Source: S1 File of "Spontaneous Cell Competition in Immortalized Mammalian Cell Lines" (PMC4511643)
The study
The authors make fluorescently labelled sub-clones of common immortalised mammalian cell lines, grow them alone or mixed with other clones or parental cells, and test whether and how neighbouring cells affect each other's division and survival.

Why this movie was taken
It follows individual cells of two human U2OS osteosarcoma clones at different distances from each other. R1 cells carry H2B-mCherry (red nuclei); YFP cells carry H2B-Venus (green nuclei). R1 cells were plated as a spot on a glass-bottom dish, allowed to attach, then overlaid with YFP cells. No drug treatment is described. Single field across the spot edge: mixed red and green on the left, almost only green on the right; a greyscale cell image appears to lie underneath. Leica DM6000 B videomicroscope; stated as 15 min per frame over 72 h, but the printed clock runs about 80.7 h (13 July 2011, 6:25 PM, to 17 July, 3:05 AM). Scale bar 250 µm.

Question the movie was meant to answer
How do the numbers, division, death and attachment of the cells change over time, and does this depend on where they lie relative to the other clone?

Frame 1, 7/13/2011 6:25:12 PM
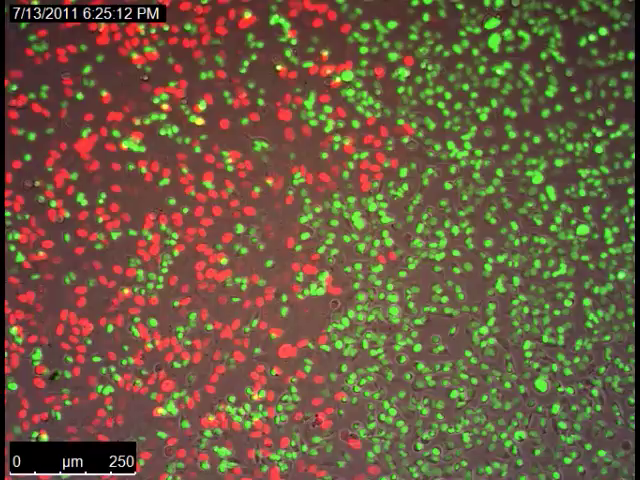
Two clones of the same human osteosarcoma line, U2OS, share this dish. Each carries a fluorescent histone H2B that is built into chromatin, so every labelled nucleus reveals its clone and can later show division (condensed, then paired chromatin) or death (shrunken, fragmented chromatin). U2OS cells are adherent: they settle, grip the substrate through integrins, flatten, and then migrate and divide until crowding slows them. The experiment asks whether a cell's fate depends on which clone surrounds it, with the spot edge giving mixed and nearly pure neighbourhoods in one dish.

The R1 cells are already established. Their nuclei are mostly large, smooth ovals, as expected of spread cells, and they form a patchy, subconfluent population with open substrate between them. The YFP cells look more recently settled: many nuclei inside the spot are small and round, sitting singly or in clumps between R1 cells, and a few overlap R1 nuclei, probably because those cells landed on top. Beyond the edge, YFP cells are much denser. YFP cells are therefore sparser within the spot from the start, perhaps because R1 cells occupied attachment sites or seeding was uneven. That difference is a starting condition and cannot yet be read as YFP cell loss.

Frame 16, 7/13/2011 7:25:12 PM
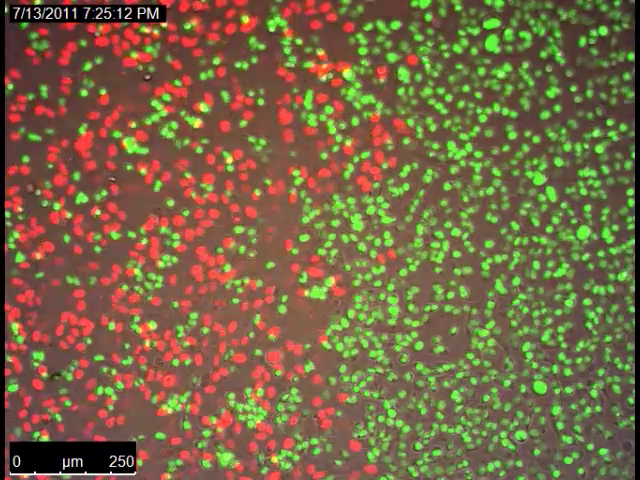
Over this hour the cells mostly adjust their positions and contacts, with no clear change in either clone's numbers. The YFP cells within the spot stay attached singly or in clumps, and neighbours shift by about a nuclear width or less. Many YFP nuclei remain compact and rounded beside the broader R1 ovals, so these cells are probably still spreading, slowed where they sit against or on top of R1 cells. Outside the spot, YFP cells hold their dense, fairly even carpet.

One R1 cell near the spot edge does change: its very large nucleus, bright and smooth for most of the hour, ends as a pale, diffuse patch. A giant nucleus suggests a polyploid cell, common in U2OS. It may be rounding up for mitosis, which lifts chromatin out of focus, or dying; paired daughter chromatin or fragments would decide. The boundary holds, and neither clone yet shows position-dependent loss.

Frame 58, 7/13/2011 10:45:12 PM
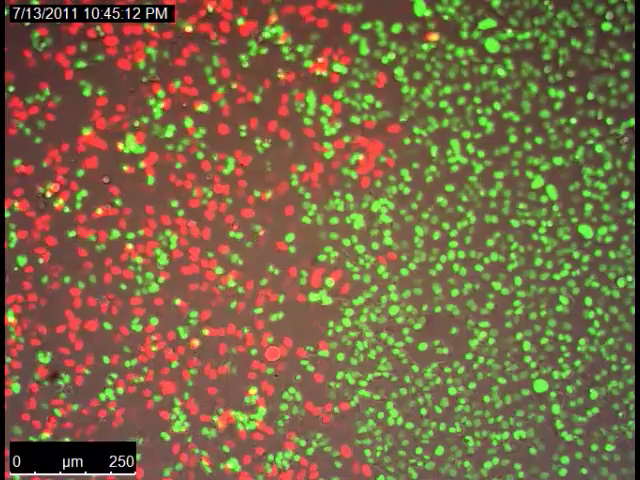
The first position-dependent difference is probably emerging: some YFP cells within the spot seem to be losing their grip rather than completing their spreading. More of them now appear as small, bright-edged spheres, singly or in tight clumps, and a few are pale and grainy beside dark, unlabelled bodies that may be dead cells. Rounding alone could mean poor attachment, mitosis or early death, and YFP numbers here have not clearly fallen. Outside the spot, the YFP carpet keeps its density, and its cells are dividing: one nucleus rounds up with brighter H2B-Venus, then gives way within about an hour to two neighbouring nuclei.

R1 cells stay spread and keep migrating, and some near the edge gather into a tighter cluster. Mixed signals where the clones touch most simply mean cells lying on top of one another, though uptake of dying cells is possible.

The giant R1 cell is now a pale, sharply outlined sphere, confirming that it has rounded up. It shows no paired daughters or fragments, so delayed mitosis and death both remain possible.

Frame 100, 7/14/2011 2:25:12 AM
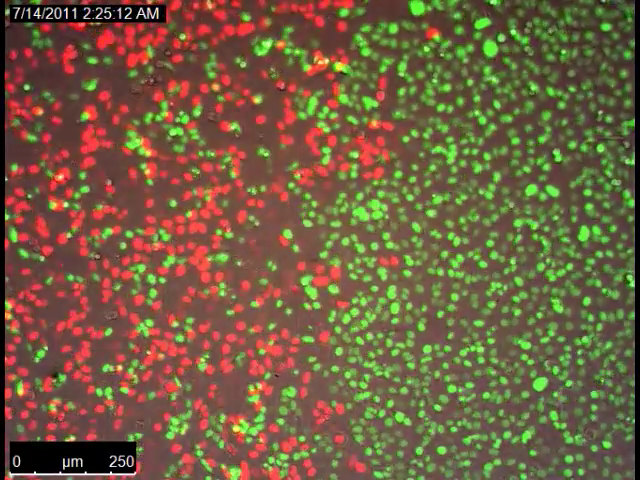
YFP cells within the spot are now probably being lost, though slowly and patchily. Isolated YFP nuclei look somewhat sparser and smaller between the R1 cells, and more grainy, unlabelled bodies lie among them, notably in one group deep inside the spot. These bodies are likely dead cells whose clone can no longer be read. Detachment, or migration out of clumps, could also thin the YFP cells: one large clump loosens without vanishing. The YFP carpet outside stays dense, and another of its nuclei divides into two that settle side by side, so any loss is local.

R1 cells stay spread and keep moving, and the tighter cluster near the edge has loosened. One R1 nucleus in the spot probably divides, a single oval giving way to two.

The giant R1 cell stayed round for over an hour after the last note, then broke within about 40 minutes into unequal lobes and small bodies. A speckled H2B-mCherry patch remains beside several smooth R1 nuclei. An abnormal, multipolar division or death by fragmentation would each fit. At the edge, a bright mixed-signal cell appeared for about an hour, then disappeared; brief overlap with a rounded cell explains this more simply than fusion.

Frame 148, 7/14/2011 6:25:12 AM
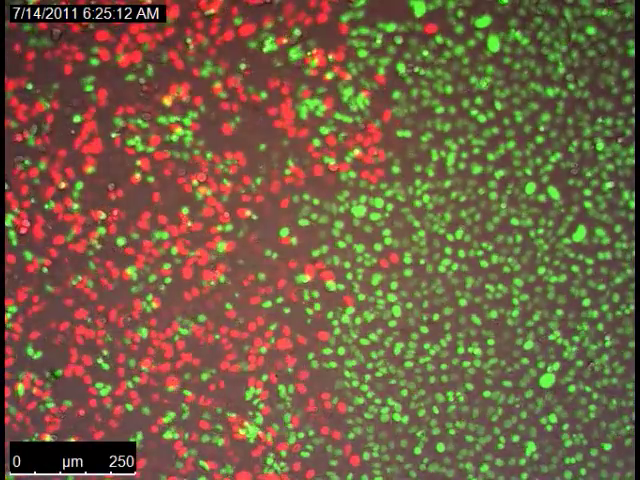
YFP cells within the spot are still thinning slowly, and some of this loss now looks like death. Deep inside the spot, a few YFP cells break down over an hour or two into a grainy patch with faint, speckled H2B-Venus, as expected of fragmenting chromatin. This ties at least some of the grainy bodies to the YFP clone. Elsewhere in the spot, YFP clumps loosen into smaller groups, so dispersal explains part of the thinning, and detachment may add to it.

R1 cells are dividing among them. Deep in the spot, one R1 cell rounds into a sharply outlined sphere, then separates within about an hour into two small H2B-mCherry bodies that move apart, as expected of normal mitosis. Rounding of R1 cells here is therefore not always death, though other R1 spheres have not yet resolved.

Beyond the edge, the YFP carpet stays dense with smooth nuclei, and its giant nuclei persist, so neither YFP cells in general nor very large ones are failing. The loss therefore seems to depend on being among R1 cells, but contact, poor attachment and secreted signals remain possible causes.

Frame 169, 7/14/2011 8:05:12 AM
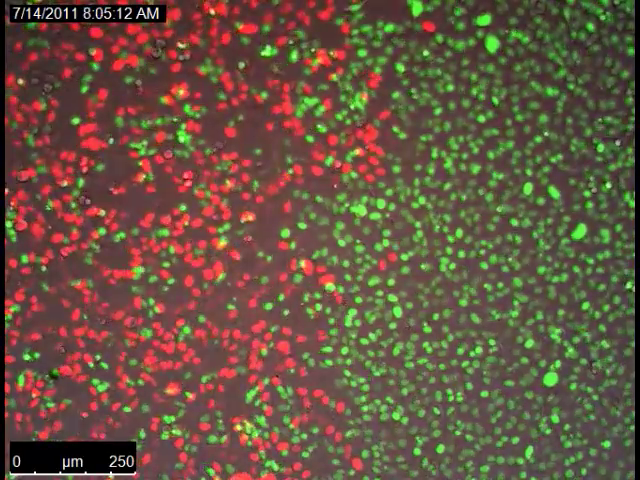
The spot is still where cells round up and break down, and two rounded R1 cells now take different courses. One, inside the spot, stays spherical for at least 80 minutes, then ends as two touching H2B-mCherry bodies; a slow division fits best. Another, deeper in, loses its smooth outline and separates into unequal lobes of different brightness, which fits apoptotic blebbing or an abnormal division. The two bodies from the earlier R1 division stay apart as separate nuclei, so that mitosis was completed.

Nearby, unlabelled spheres give way to clusters of smaller bodies, as expected if dead cells are fragmenting into apoptotic bodies, though drifting debris could also gather this way. Their clone cannot be read.

YFP cells in the spot mostly rearrange: one large clump shifts and stretches into smaller groups, with only slight further thinning. One mixed-signal cell persists through the interval, so brief overlap does not explain it; a YFP cell riding on an R1 cell or uptake of YFP remains is possible. The YFP carpet outside remains intact.

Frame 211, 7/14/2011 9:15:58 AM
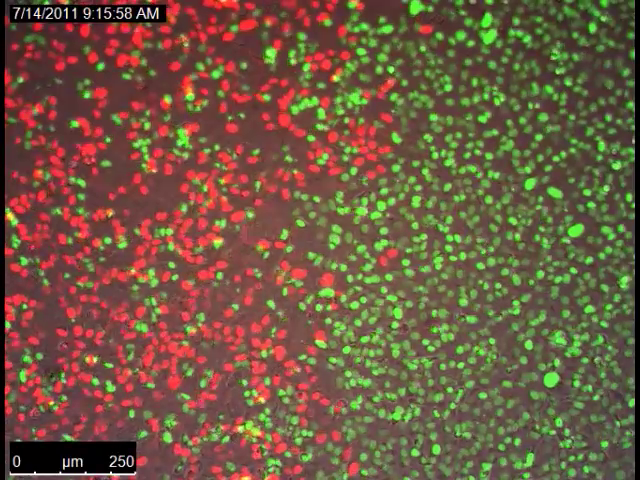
R1 cells in the spot are both dividing and dying. The R1 cell that ended the last interval as two touching bodies flattens into separate nuclei, and deep in the spot another small R1 nucleus separates cleanly into a matched pair. Close by, the lobed R1 cell gives way to a lasting cluster of dim H2B-mCherry pieces, as expected of fragmenting chromatin. Division can therefore replace R1 cells lost here.

The YFP cells still in the spot mostly persist, so thinning does not clearly continue. Between R1 cells, YFP clumps stretch and regroup while many single nuclei stay sharp. The printed clock advances only six seconds over the last part of the interval, yet cells of both clones move by a nuclear width or more. Such crawling must take tens of minutes to hours, so rates cannot be taken from that clock.

The unlabelled round bodies largely disappear. They may have drifted off or been engulfed, but a focus change that sharpens the YFP carpet's nuclei could also hide them. Outside, the carpet stays dense, its giant nuclei survive, and one of its nuclei divides; the clone boundary remains in place.

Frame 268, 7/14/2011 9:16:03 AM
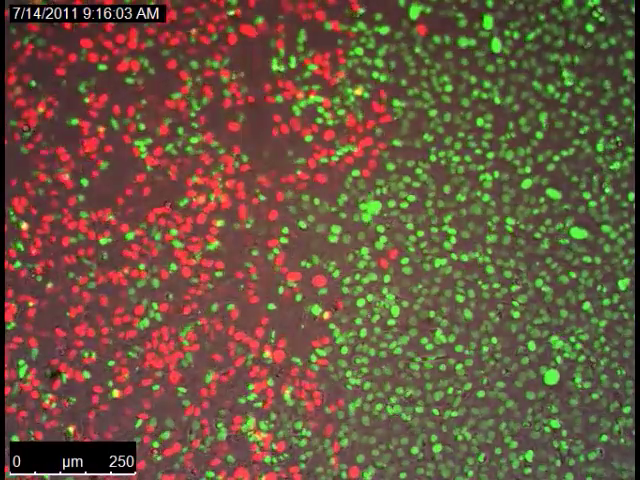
YFP clumps inside the spot are breaking up mainly by dispersal, with some cell death alongside. The tightest clump, deep among the R1 cells, loosens early into separate small nuclei, which then persist between R1 neighbours. This fits cells finally gaining substrate and crawling apart, and YFP numbers here nearly hold. Nearby, a pale, grainy sphere with weak H2B-Venus lasts for several frames, then gives way to small specks, probably a dying YFP cell fragmenting.

Dark-rimmed, unlabelled bodies appear again within the spot, so the earlier disappearance did not mark the end of cell death. Small mixed-signal cells come and go, some at the edge; overlap or uptake of remains could explain them.

R1 cells stay numerous and spread. Just beyond the edge, YFP cells draw into a clump, while the surrounding carpet keeps proliferating: in at least two cells the H2B-Venus condenses, then parts into two bodies that move apart. Its giant nuclei remain intact. The clock advances five seconds, again far too little for this migration or for mitosis.

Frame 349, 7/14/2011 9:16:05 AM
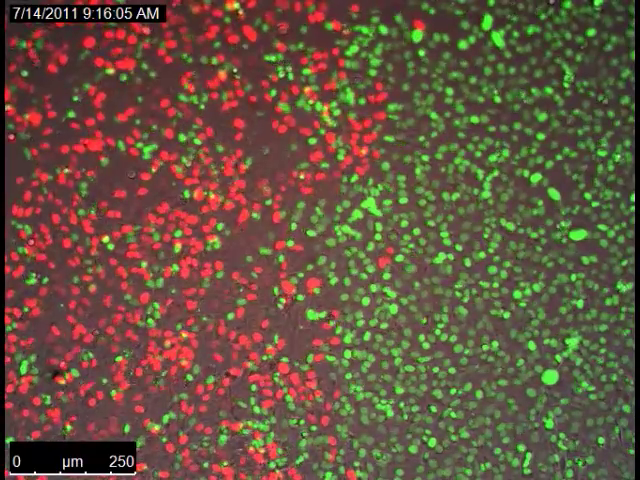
YFP cells inside the spot are probably still dying one by one rather than in a single wave. Deep among the R1 cells, a small group of sharp YFP nuclei becomes grainy and speckled, then ends dim, as expected if chromatin is fragmenting, although focus could add to the fading. Elsewhere in the spot, YFP clumps shift and regroup and many nuclei survive, so crowding by R1 cells is not uniformly lethal.

Several rounded bodies, some with faint H2B-mCherry, stay nearly fixed while neighbours crawl past. A U2OS cell usually completes mitosis in about an hour, so such persistence favours dead or arrested cells, possibly including R1 cells. Most R1 cells remain spread and numerous. One of the two R1 cells isolated beyond the edge divides, leaving three nuclei, so being surrounded by YFP cells does not by itself block R1 division.

Just beyond the edge, the YFP clump partly loosens, then regathers into a stretched group, so its contacts are changeable. In the carpet, further YFP nuclei divide, and its giant nuclei and the clone boundary persist. The two-second clock advance cannot give rates.

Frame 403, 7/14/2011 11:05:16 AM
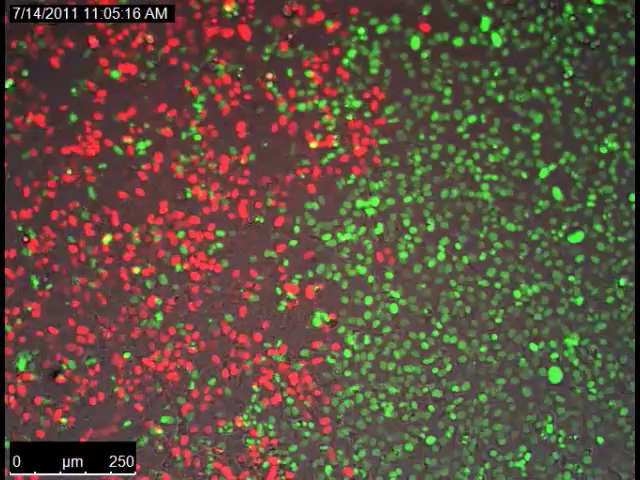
YFP cells inside the spot continue to thin slowly, while those in the carpet outside hold their density and divide. Among the R1 cells, single YFP nuclei look sparser and often smaller or dimmer, though the clumps mostly shift and regroup. Near the edge, pale or dark-rimmed spheres, some with weak H2B-Venus, come and go among the YFP cells, so rounding and probably death continue there; detachment could add to the loss. In the carpet, a YFP nucleus condenses and separates into two that then round out again, as expected of completed mitosis.

Deep in the spot, one mixed-signal cell lasts throughout. It briefly becomes two touching bodies, then reads as one again. Brief overlap no longer explains it; uptake of a dying neighbour's chromatin, a tightly attached YFP cell or fusion could.

R1 cells stay spread and numerous, and one deep in the spot parts into two matched nuclei, probably a division. The three R1 nuclei beyond the edge survive among YFP cells and move slightly apart. The giant nuclei of both clones persist. The clock stalls at first, then runs about 100 minutes, when movement is modest.

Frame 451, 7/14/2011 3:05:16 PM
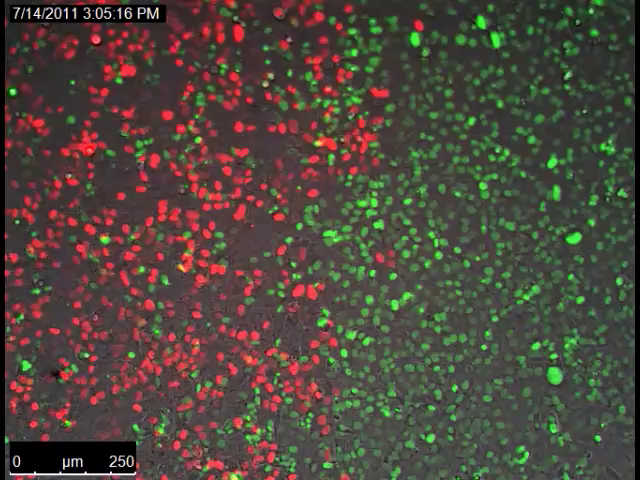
YFP cells among the R1 cells are now falling faster, by death as well as dispersal. Deep in the spot, one YFP nucleus splits into two bodies that shrink to dots and vanish over about three hours. Neither daughter spreads, so this is fragmentation, or a division whose products both died. One YFP clump holds together for about three hours, then ends as a few small, faint nuclei, while a bright, rounded YFP cell nearby fails to spread. Fading alone is weak evidence, because H2B-Venus also dims across the carpet, probably from focus or exposure. The carpet itself stays dense, keeps its giant nuclei and shows a clear division, from condensed chromatin to two separated bodies.

Some R1 cells stall: one in a tight R1 cluster and another deeper in the spot appear as outlined spheres and stay round for about two hours. That is long for U2OS mitosis, so arrest or death is likelier than normal division, though no fragments appear. Another R1 nucleus, in the upper part of the spot, instead splits into two that move apart, so R1 division continues.

The long-lived mixed-signal cell persists, and a second lasts at least an hour, consistent with stable attachment or uptake of remains; fusion is not excluded.

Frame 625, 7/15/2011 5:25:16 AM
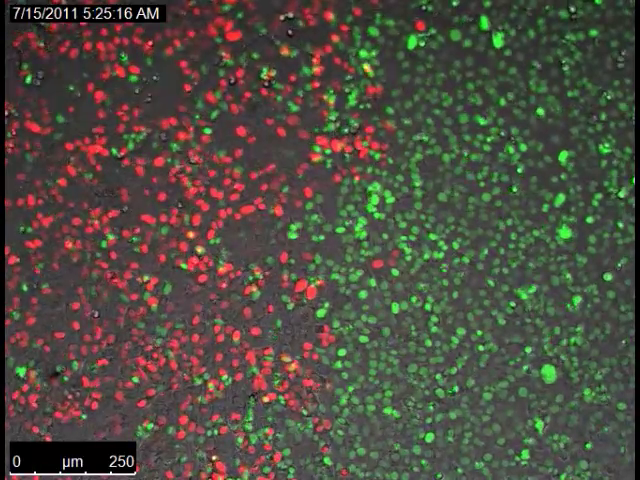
YFP cells in contact with R1 cells are now dying more visibly, although survivors remain scattered through the spot. Deep inside it, one small YFP clump gathers over the first hours, then acquires dark-rimmed, unlabelled spheres that stay beside the remaining H2B-Venus. This links at least some of those bodies to YFP cells, probably as apoptotic remains. Similar spheres accumulate late among YFP cells at the upper edge of the spot, where R1 cells press closest, and mixed signals there could be overlap or uptake of debris.

The carpet is not spared entirely: a few isolated YFP clumps turn grainy. Its cells nevertheless keep dividing. Several smooth YFP nuclei condense into a bright plate and separate into two, within about an hour each, so mitosis runs at a normal pace away from R1 cells.

The stalled R1 cell in the tight cluster stayed round for at least two more hours before its sphere disappeared, favouring arrest or death over normal mitosis. Other R1 cells in the spot divide, at least two leaving separate daughter nuclei, yet R1 numbers barely change, so division there is probably offset by loss. The three nuclei beyond the edge survive without increase over these 14 hours.

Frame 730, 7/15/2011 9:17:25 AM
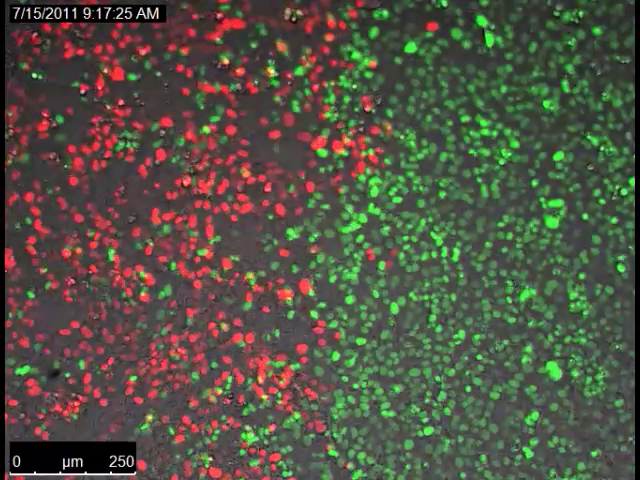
Death now looks plainer among R1 cells as well as YFP cells where the clones mix. Deep in the spot, an R1 cell rounds up and stays as a sharply outlined body for at least 80 minutes by the clock and many frames beyond, at first with a second round body pressed against it, then ends smaller, without a clear daughter pair. Prolonged mitotic arrest or death fits better than normal division. More R1 cells are dark-rimmed at the end, some at the upper edge.

A YFP group in the spot tightens, its nuclei sharpen, then it ends speckled and dark-rimmed, probably fragmenting. Scattered YFP survivors remain, with no obvious overall drop here.

Division contrasts with this outside the spot. In the carpet, a YFP nucleus flattens into a metaphase plate and splits into two neighbouring nuclei. Just beyond the edge, the largest R1 nucleus among the YFP cells condenses and parts into a bright pair, raising that small group from three to four. The carpet stays dense and its giant nuclei persist, but more clumps look grainy, so some death is not confined to contact with R1. The clock again stalls, so rates are unreliable.

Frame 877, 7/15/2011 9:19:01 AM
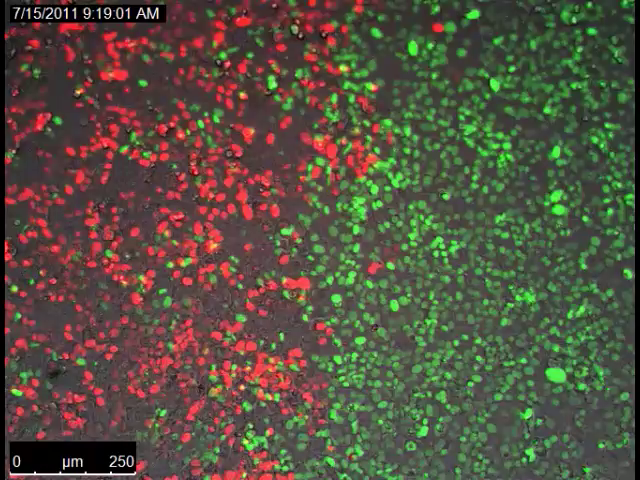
YFP cells in the spot hold their numbers over this interval, because division and death now run together. One YFP nucleus near the edge, and another deep among R1 cells, condense and separate into two, so R1 neighbours do not stop YFP cells entering or finishing mitosis. More unlabelled, dark-rimmed bodies lie between the R1 cells, probably remains of dead cells. Near the upper edge, one grainy YFP group gives way to a large outlined sphere, then to closely placed bright nuclei, which could be mitosis or regrouping.

R1 cells also divide: one near the spot edge parts into two nuclei that drift apart. Another nearby becomes a sphere and stays round through the later frames, again favouring arrest or death, though it has not fragmented.

In the carpet, divisions continue, and one giant YFP cell crawls steadily for roughly 100 µm. Very large cells therefore remain motile, and hours must have passed, not the 96 seconds on the clock.

The daughters of the R1 division just beyond the edge stay bright and close together. The clone boundary holds.

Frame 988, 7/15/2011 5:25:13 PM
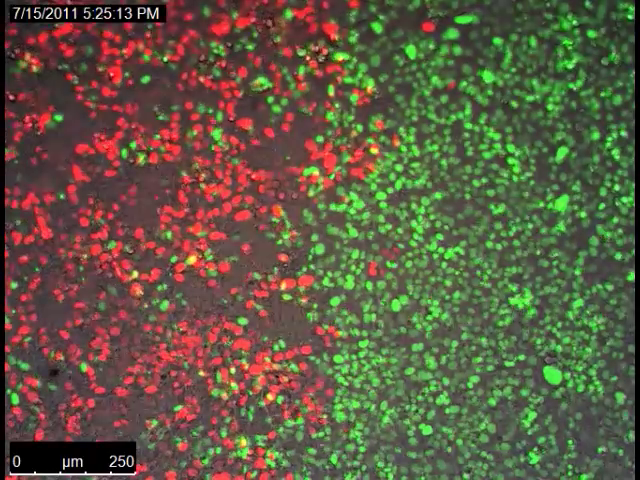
Death and division run side by side among the R1 cells, while the YFP carpet outside holds or slightly tightens its packing. Over these eight hours, dark-rimmed spheres gather into tight groups at the upper edge of the spot, some touching weak H2B-Venus or H2B-mCherry, so both clones probably contribute remains. Another such group deep in the spot builds up, then largely disperses, as expected of loose apoptotic bodies that drift away or are engulfed.

Contact with R1 cells is still not uniformly lethal. One YFP nucleus in the spot condenses and separates into two that spread again, and a small R1 nucleus deep inside parts into two as well. Two isolated YFP cells deep in the spot stay bright and nearly stationary throughout, and one YFP group draws together and persists. YFP numbers in the spot do not clearly fall. Mixed-signal cells are more conspicuous at the end; overlap or uptake of debris could explain them, but both reporters and the background also brighten then.

A large R1 cell ends rounded, its fate unresolved. In the carpet YFP cells keep dividing, and the giant YFP cell has nearly stopped crawling. The R1 cells beyond the edge survive.

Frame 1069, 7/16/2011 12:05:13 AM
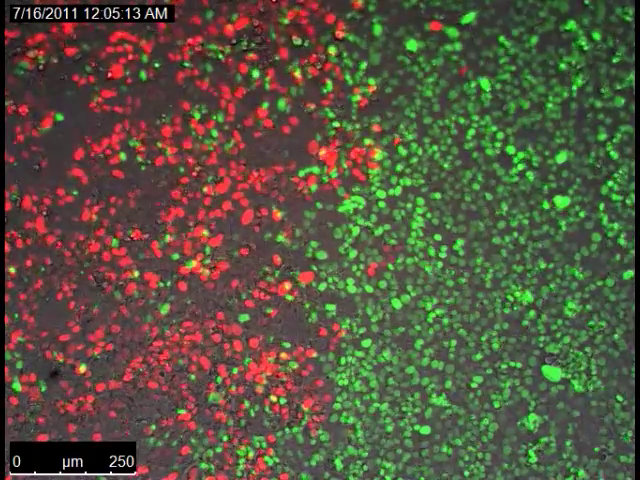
The mixed zone changes slowly over these nearly seven hours: YFP cells keep turning over in contact with R1 cells, without a clear further drop in number. A bright YFP clump deep in the spot opens into separate nuclei within the first two hours, and these stay sharp between R1 cells to the end. Dispersal rather than death therefore accounts for its loss as a clump. Dark-rimmed bodies gather briefly among a neighbouring mixed group, then thin out, as expected of loose remains that drift off or are engulfed.

One isolated YFP cell stays pressed against an R1 cell throughout, so contact alone does not kill quickly. A large R1 cell keeps its broad nucleus for the whole interval with a small dark body on it. Attached debris explains this more simply than mitosis.

In the carpet, mitosis continues: one round YFP nucleus condenses into a plate, then separates into two nuclei within about an hour. YFP cells beside the now stationary giant cell end as a grainy, dark-rimmed cluster, probably crowding with some death. The R1 cells beyond the edge survive without expanding over this interval, and the clone boundary holds.

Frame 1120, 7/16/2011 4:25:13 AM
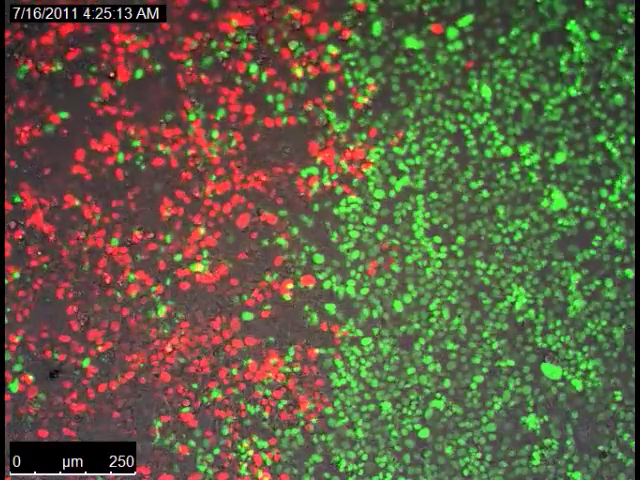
The mixed zone turns over slowly rather than collapsing: over four hours neither clone shows a clear change in number, and R1 cells divide as well as die. Deep in the spot, a large R1 nucleus contracts, then parts into two nuclei that spread side by side. One YFP cell reads as mixed-signal for roughly two hours, then a separate YFP nucleus is seen there again. If it is the same cell, overlying an R1 neighbour explains the signal better than fusion. Other mixed-signal cells persist, so stable attachment or uptake remains possible for them. The isolated YFP cell pressed against an R1 cell still survives, strengthening the case that contact alone does not kill quickly.

A nearby group of dim, dark-rimmed R1 fragments lasts for hours and then fades, as expected of remains dispersing or being engulfed. Dark-rimmed bodies also thin at the upper edge, though softer focus late on could hide some.

In the carpet, the grainy YFP cluster beside the giant cell largely disperses while that cell stays put. Loss of dying cells or simple loosening would fit. The surrounding carpet stays dense, and the R1 cells beyond the edge survive without expanding over these hours.

